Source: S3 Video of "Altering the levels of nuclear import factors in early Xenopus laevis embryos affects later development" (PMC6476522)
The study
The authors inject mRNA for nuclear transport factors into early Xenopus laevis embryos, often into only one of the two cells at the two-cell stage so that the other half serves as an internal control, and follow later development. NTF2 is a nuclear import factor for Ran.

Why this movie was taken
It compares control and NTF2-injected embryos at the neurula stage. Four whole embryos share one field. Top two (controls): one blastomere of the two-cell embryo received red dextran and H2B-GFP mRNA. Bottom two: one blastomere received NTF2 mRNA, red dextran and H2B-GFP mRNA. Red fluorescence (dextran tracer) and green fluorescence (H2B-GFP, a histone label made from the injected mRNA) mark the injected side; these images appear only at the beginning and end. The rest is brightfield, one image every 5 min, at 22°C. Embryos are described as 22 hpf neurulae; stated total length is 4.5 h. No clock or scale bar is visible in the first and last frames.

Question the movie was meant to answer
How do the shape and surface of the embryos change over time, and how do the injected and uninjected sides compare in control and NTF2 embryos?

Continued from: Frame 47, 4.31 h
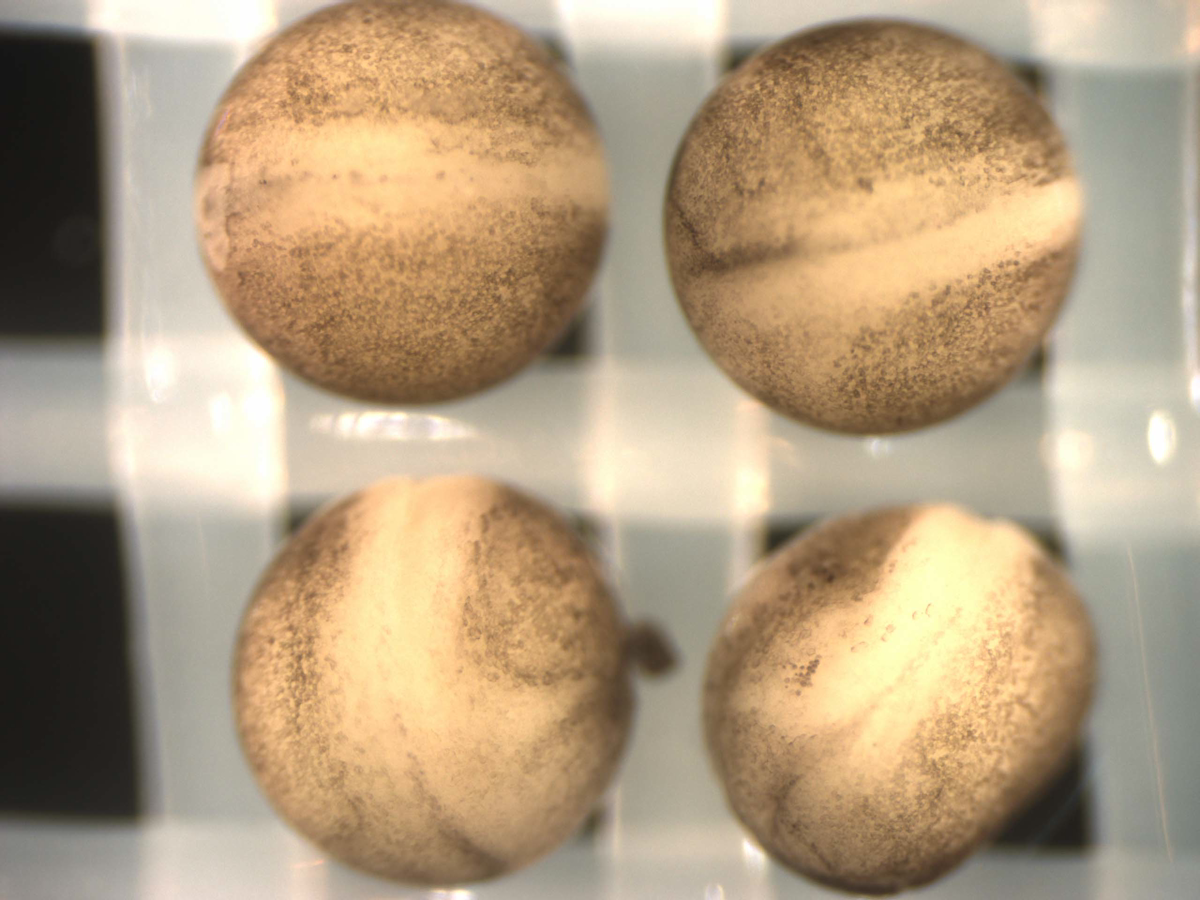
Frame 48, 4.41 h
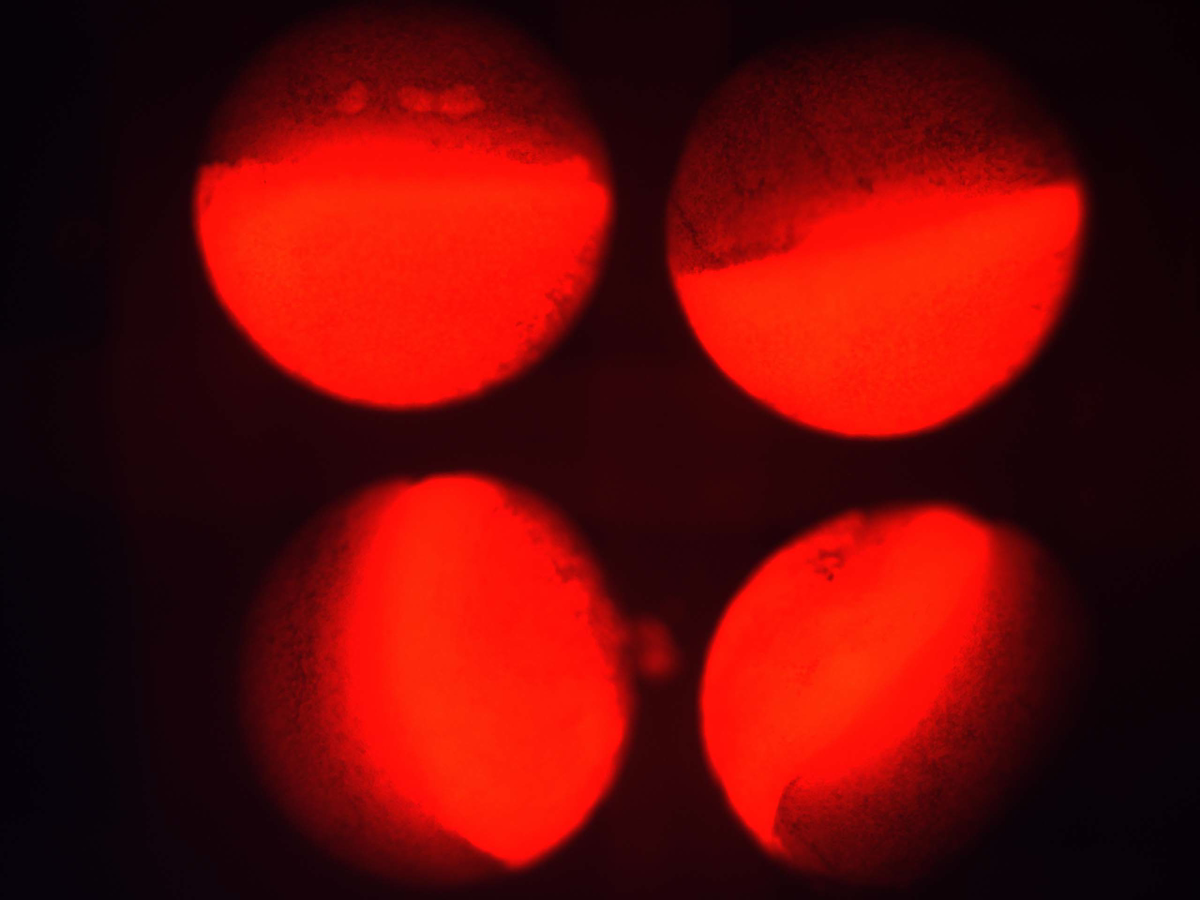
The bodies do not visibly change shape over these six minutes, but dextran again reveals lineage. Descendants of the injected blastomere still occupy one coherent half of each embryo, with no sign of extensive mixing across the midline. The NTF2 halves are also filled, without an unlabelled gap, so there has been no large-scale loss of injected-side cells. Small losses could be hidden by this bright signal.

In several places the signal spills past the midline groove into pale tissue and drops where pigment begins. It probably scatters through pale neural tissue and is absorbed by pigmented ectoderm, so its edge is not an exact measure of convergence.

The body on the NTF2 embryo's labelled flank glows weakly. It may contain cells extruded from the injected lineage before filming, though reflected light or autofluorescence could do this too. The lobed patches on one control's unlabelled side match no brightfield structure and are probably reflections, not stray descendants.

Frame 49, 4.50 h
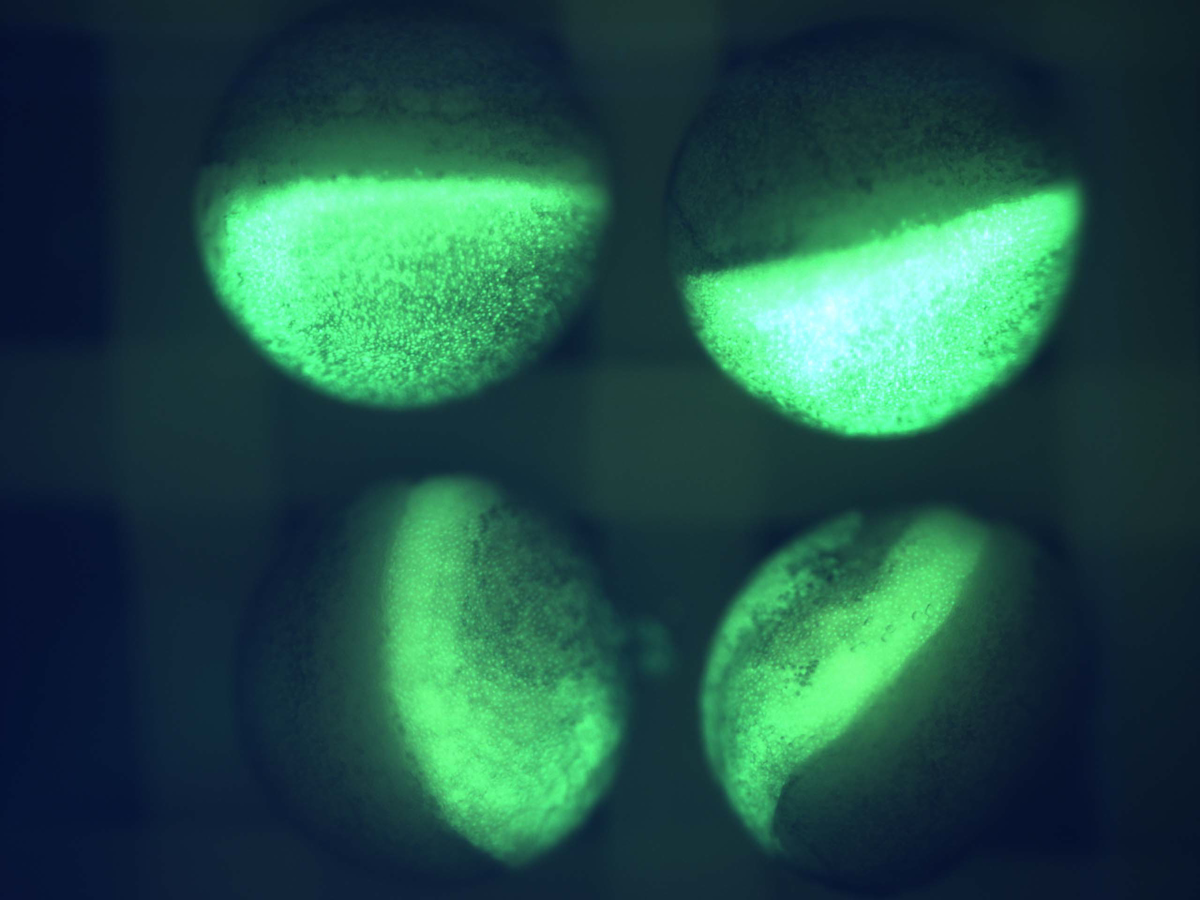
The injected lineage still forms a continuous nucleated epithelium after several hours of convergence and extension, as H2B-GFP shows. In both NTF2 embryos, closely spaced nuclear puncta fill the pale dorsal band and continue, dimmer, through the pigmented ectoderm. Those darker patches therefore still contain labelled cells, probably screened by pigment, and are not bare areas. No large gap is visible, although scattered cell losses would be hard to detect.

The histone border is narrower and cleaner than the dextran edge, which supports scatter as the source of the dextran spill and fits little mixing across the midline. The border has moved since the first GFP image: toward the uninjected side in one NTF2 embryo and toward the injected side in the other, with only small shifts in the controls. Because the two go opposite ways, roll or uneven convergence explains this better than a consistent NTF2 effect.

The NTF2 halves are somewhat brighter than at the start, so histone has probably kept accumulating, but they remain dimmer than the controls. Less import, mRNA dose or translation could explain that; nuclear size cannot be judged. The flank body glows faintly without distinct nuclei, so its origin stays unresolved.

The movie ends with lineage and injected-side integrity preserved, and no new left-right difference that can be assigned to NTF2.

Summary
A *Xenopus* neurula builds its dorsal axis by narrowing neural tissue toward the midline while epidermis spreads over it; NTF2 tests whether altered Ran import disturbs this on one side. Dextran (0.00 h) and H2B-GFP (0.09 h) show that descendants of the injected blastomere form one coherent half, and brightfield (0.19 h) puts their border near the dorsal midline, so each embryo has an internal control. All four already had an axis. NTF2 embryos had broader pale tissue and patchier pigmented ectoderm on the injected side.

From 0.19 to 4.31 h, all four dorsal surfaces converged and extended steadily, lengthening by about 9-17% along the axis and narrowing by about 5-8% in controls and 12-25% in NTF2 embryos. Outlines stayed round, probably because the vitelline envelope confines the axis. In one NTF2 embryo the mid-axis groove faded mainly between about 1.4 and 2.5 h, probably through fold joining. In the other, rounded cells present from the start moved with the sheet. Lineage halves remained continuous and nucleated at 4.41-4.50 h.

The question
Partly. Body outline hardly changed in either group, but the surface did: pigment marks moved toward the midline and apart along it in every embryo. The left-right difference in both NTF2 embryos, with paler tissue and patchier pigment on the injected side, was there at 0.19 h. It did not come from slower convergence during filming: in one NTF2 embryo the injected half narrowed by about 29% and the uninjected half by 17%; in the other, about 7% and 3%, although that embryo also rolled. The controls were uneven too, one favouring each side. No tearing or active shedding was seen on NTF2 sides, and fluorescence at 4.50 h shows no large loss of injected cells. Two embryos per group, unmatched orientation and foreshortening near the edges prevent attributing the initial asymmetry, or the faster narrowing, firmly to NTF2.

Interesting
1. One NTF2 embryo narrows most, and its injected-side pigment border moves about a tenth of the embryo's diameter. It may be catching up from a wider neural plate, or be slightly younger than the others. Movement: sure; cause: unsure. Timed siblings filmed from the start of neurulation, with both sides tracked, would separate a delay from a lasting defect.

2. The same embryo loses its mid-axis groove, and the crease left at one end then shortens, while a dark seam persists at the other end. Folds may be sealing regionally, or the groove may be shallowing without closure. Fading: fairly sure; cause: unsure. Sections stained for neural and epidermal markers would show whether the tube is closed.

3. Ring-like rounded cells and a pigmented cluster persist on the injected side of the other NTF2 embryo, keeping their neighbours as the sheet moves. They could be partly extruded or dying cells, or harmless pigment gathering. Persistence: sure; meaning: low confidence. Confocal imaging of membranes, ZO-1 and cleaved caspase-3, scored on both sides, would distinguish these. The body on the first NTF2 embryo's flank moved against the ectoderm beneath it, so it is probably not part of the sheet; sectioning could test for extruded labelled cells.

4. One control has a smooth, sharp-edged unpigmented patch at one end of its axis, which lengthens from about a sixth to a quarter of the embryo's diameter. It could be exposed tissue, a blister or overlying debris. Surface irregularity alone is therefore not a mark of NTF2.

5. Histone signal in NTF2 halves brightens but stays dimmer overall, especially across pigmented patches, yet puncta continue there. Pigment screening probably explains the patches; reduced import or dose might explain the overall dimness. Moderate and low confidence respectively. Albino embryos, matched dextran levels and confocal nuclear measurements would test this.

